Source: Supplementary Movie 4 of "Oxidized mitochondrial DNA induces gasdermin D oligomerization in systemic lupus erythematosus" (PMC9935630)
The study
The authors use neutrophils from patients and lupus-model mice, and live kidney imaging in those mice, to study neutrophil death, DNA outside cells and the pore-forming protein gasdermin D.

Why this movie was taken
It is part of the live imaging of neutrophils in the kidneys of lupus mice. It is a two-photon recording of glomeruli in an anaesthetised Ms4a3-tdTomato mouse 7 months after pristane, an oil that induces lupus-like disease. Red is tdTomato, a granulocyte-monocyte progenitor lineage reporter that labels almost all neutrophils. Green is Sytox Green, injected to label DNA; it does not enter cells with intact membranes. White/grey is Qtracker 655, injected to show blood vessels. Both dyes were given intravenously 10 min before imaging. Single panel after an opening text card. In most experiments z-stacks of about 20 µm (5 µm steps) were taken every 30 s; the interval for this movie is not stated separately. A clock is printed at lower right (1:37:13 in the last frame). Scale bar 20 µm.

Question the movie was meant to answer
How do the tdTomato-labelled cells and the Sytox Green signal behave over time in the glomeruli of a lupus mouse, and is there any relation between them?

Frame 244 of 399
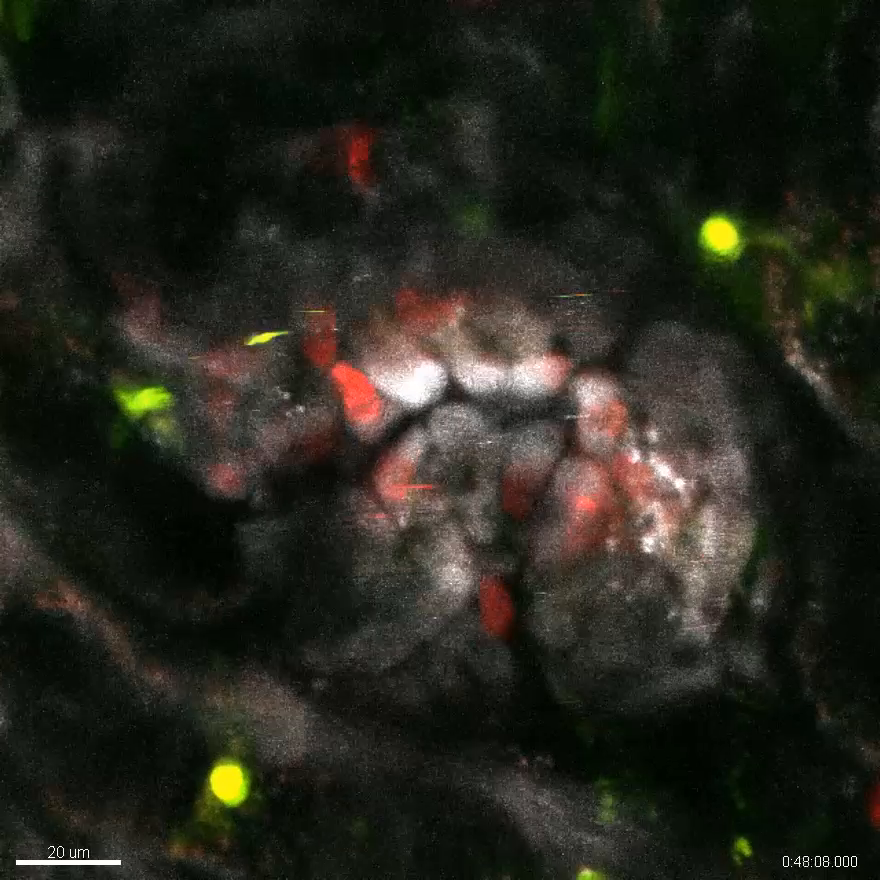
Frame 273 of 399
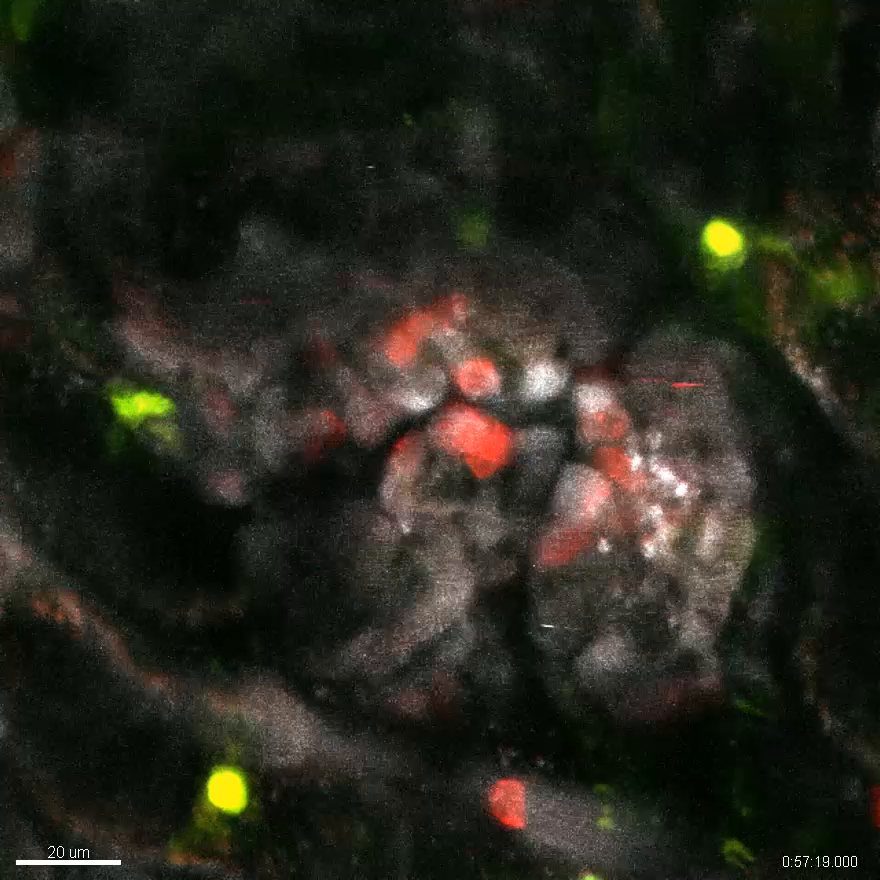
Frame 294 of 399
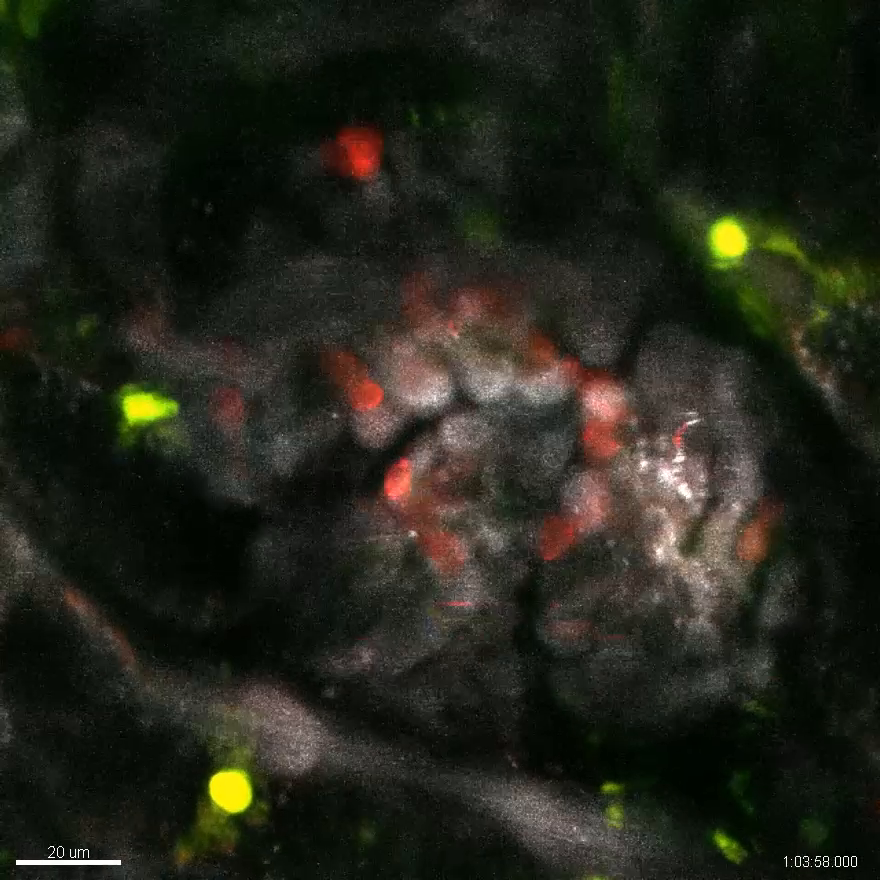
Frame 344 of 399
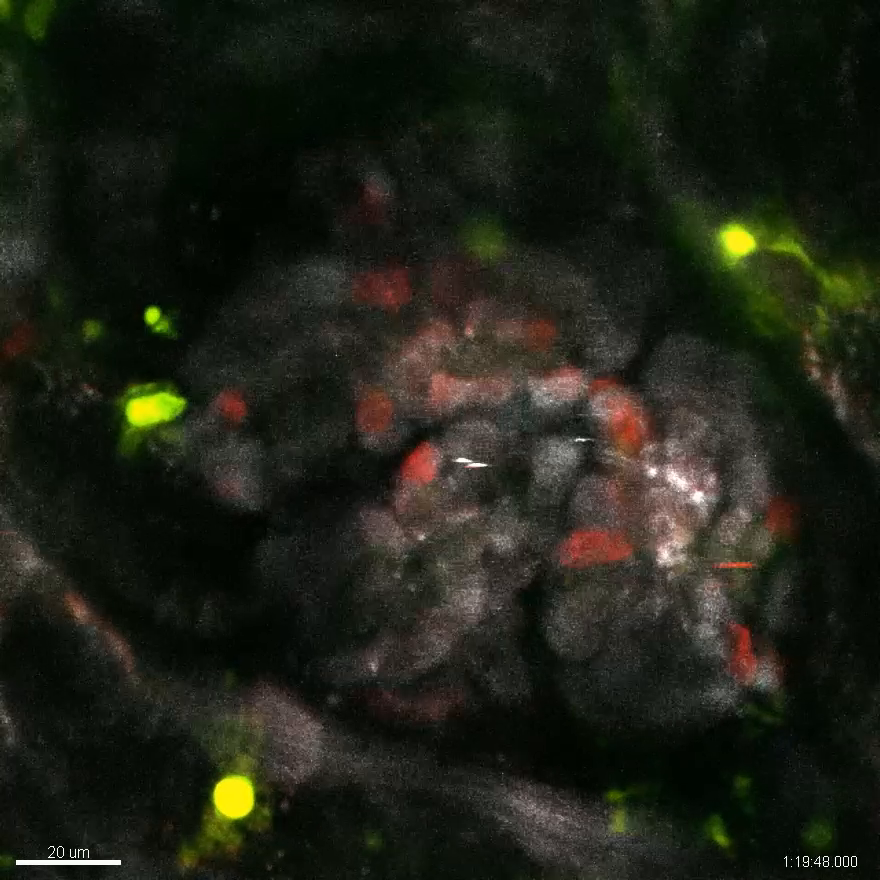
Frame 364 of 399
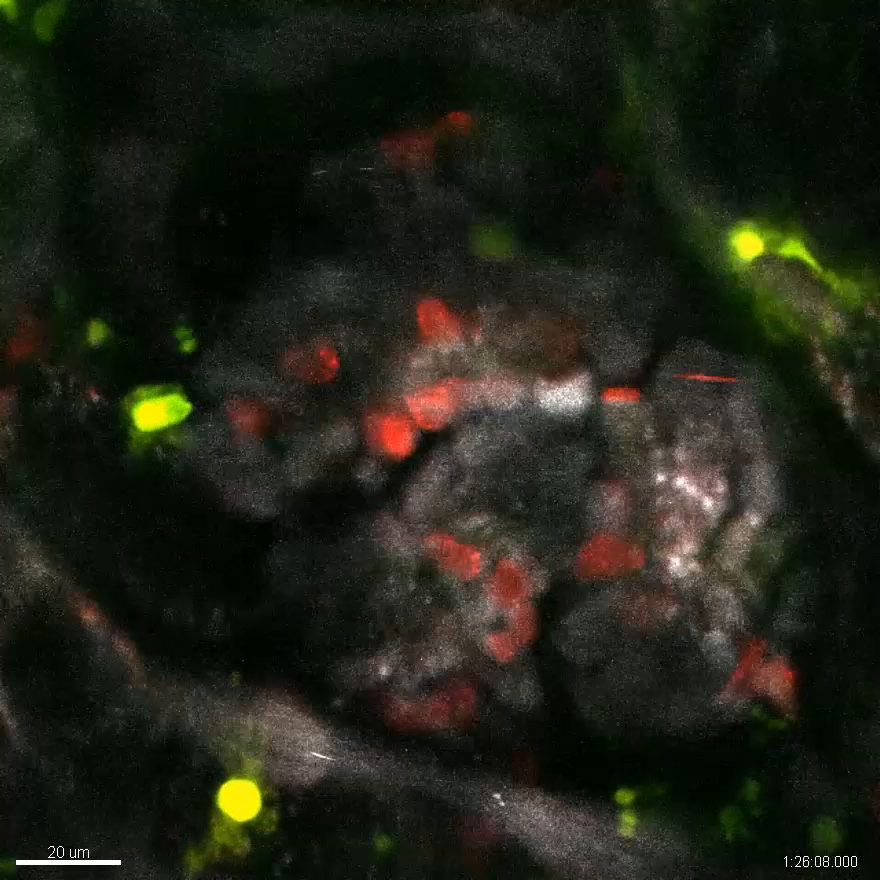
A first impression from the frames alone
A stable Sytox network forms over about 30 minutes beside a non-tdTomato body, brightening in place rather than being expelled. Seen: a faint strand at about 40 min becomes a branched structure over 30 µm across by about 1:10, then persists to the end. The compact body remains as a comet-like head. The tdTomato-channel signal is no more than spillover predicts. Inference: this best matches the mesh in the title card, yet it lies outside the tuft and no labelled cell visibly gives rise to it. Candidates are a stromal, tubular or unlabelled cell's chromatin spreading along a perivascular space, or dye slowly reaching DNA already laid down. Neutrophil death usually reshapes the nucleus before DNA spreads, and that is not seen here.

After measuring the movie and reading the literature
A DNA-dye network grows outside the kidney filter
In one lupus mouse kidney, a branched web that takes up a DNA dye brightens over about half an hour beside a compact stained body just outside the glomerular tuft; the paper already shows this web as neutrophil DNA in the glomerulus, but no labelled neutrophil is seen to make it and the movie cannot tell which cell it came from.

What cannot be decided comes first: the movie has no marker for the source cell, no DNase, no elastase or histone stain and no z-stack, and the bright body is near display saturation. Cause and cell of origin are therefore untested.

The network itself is real, at one site in one movie. A compact Sytox-positive body sits on a vessel outside the right edge of the glomerular tuft. Its connected outline is 11 µm long until 30 min, 20.5 at 40, 36.7 at 50 and 42.9 at 70, then stable, while area grows from 76 to over 700 µm². Neighbouring controls stay flat during growth. This confirms the first reader's timing and persistence.

'Brightening in place' is only partly right. A patch on the tubule side, more than 20 µm away, rises at 20-27 min, before the strand, under three registrations and in two measures. That speaks against one front leaving the body. But the strand between body and bend starts near the body (34, 35, 38 min), and the second body with arms, at lower left, fills near-first or all at once. Far-first behaviour is thus 1 of 2 bodies, and the far patch may be a separate event. The body stays compact for most of the recording, and its measured signal falls late as the arms grow, which could be DNA loss or clipping.

'Non-tdTomato' is safe for the strand, where red matches spillover, but not for the body, which early on is redder than the left Sytox body at matched brightness, though far less red than tuft cells. A dead neutrophil with little reporter left is possible.

The growth is seen in 0 of 3 other Sytox movies. Movie 3 has one comet-shaped body outside the tuft, already formed; Movies 5 and 6 are too short.

The paper shows this very site in Fig. 2f, upper-right inset, as mesh-like DNA from tdTomato+ cells, with net-like structures said to last over 30 min in glomerular capillaries. Structure and persistence are therefore published. In liver, others saw macrophages and hepatocytes take up Sytox without histone or elastase and required three markers; kidney phagocytes have branches bridging tubules and capillaries. I hold staining of a dead resident or unidentified cell and its surroundings (40%) and extracellular chromatin (40%, neutrophil source 22%) as equally likely, with dye access or small focal drift making up most of the rest. The value is a caution about how one figure panel is read, not a new phenomenon.

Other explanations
1) Extracellular chromatin spreading along a perivascular/peritubular space, about 40%: neutrophil source (the authors' reading) about 22%, another cell about 18%. FOR: head joined to arms, head-to-bend onset order, near-first filling at the second body, late fall in head signal, long persistence, slightly raised early head R/G. A dead neutrophil may have lost its reporter before the movie begins (inference). AGAINST: far patch leads the strand; nucleus mostly compact; strand red explained by spillover; no histone, elastase or DNase test.
2) Dye slowly reaching DNA already laid down or accumulating in damaged interstitium, about 10%. FOR: brightening in place; slight green rise elsewhere (capsule control 5 to 11). AGAINST: local; nearby controls flat; sites brighten at different times.
3) z-drift bringing a pre-existing structure into view, about 10%. FOR: lateral drift about 40-50 px, lost vessel signal, shared intensity peaks. AGAINST: landmark correlation 0.82-0.93, growth over 30 min in several lobes.
4) Gain, codec or spillover artefact: under 2%.
Phototoxic death over 97 min of imaging could start any of these; not testable.

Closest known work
Nearest: PMC9935630 (source, opened in passages and Fig. 2): same structure; what is left is only the timing detail (far patch leads, 1 of 2 bodies), the location outside the tuft, and doubt over the source cell.
PMC4389265 (opened, passages): intravital Sytox Green in mouse liver; requires DNA + histone + elastase; reports Kupffer cells and hepatocytes taking up Sytox without those markers, and DNase clearing DNA in 1-2 min. Same caution, different organ.
PMC6916672 (opened, passages): stellate CX3CR1+/F4/80+ kidney phagocytes bridging tubules and capillaries; shape match only, no Sytox network in passages read.
PMC9190083 (opened, passages): two-photon brain NETs with Sytox Orange plus elastase; recommends a second marker.
PMC8732379, PMC12350110 (search openings only): macrophage extracellular traps through gasdermin D; possible source, untested here.

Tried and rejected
A single front from head to far end: not supported, far patch leads under three registrations and two signals. My own earlier claim that the whole network fills far-end-first: narrowed, because the strand runs near-to-bend and the lower-left body does not show it. DNA conservation: not testable (saturation). Absence of tdTomato in the head: not established. Global gain change: rejected by flat local controls. Large focus change: not supported. Movies 1 and 2 not opened because they contain no Sytox. Searches gave no closer example.

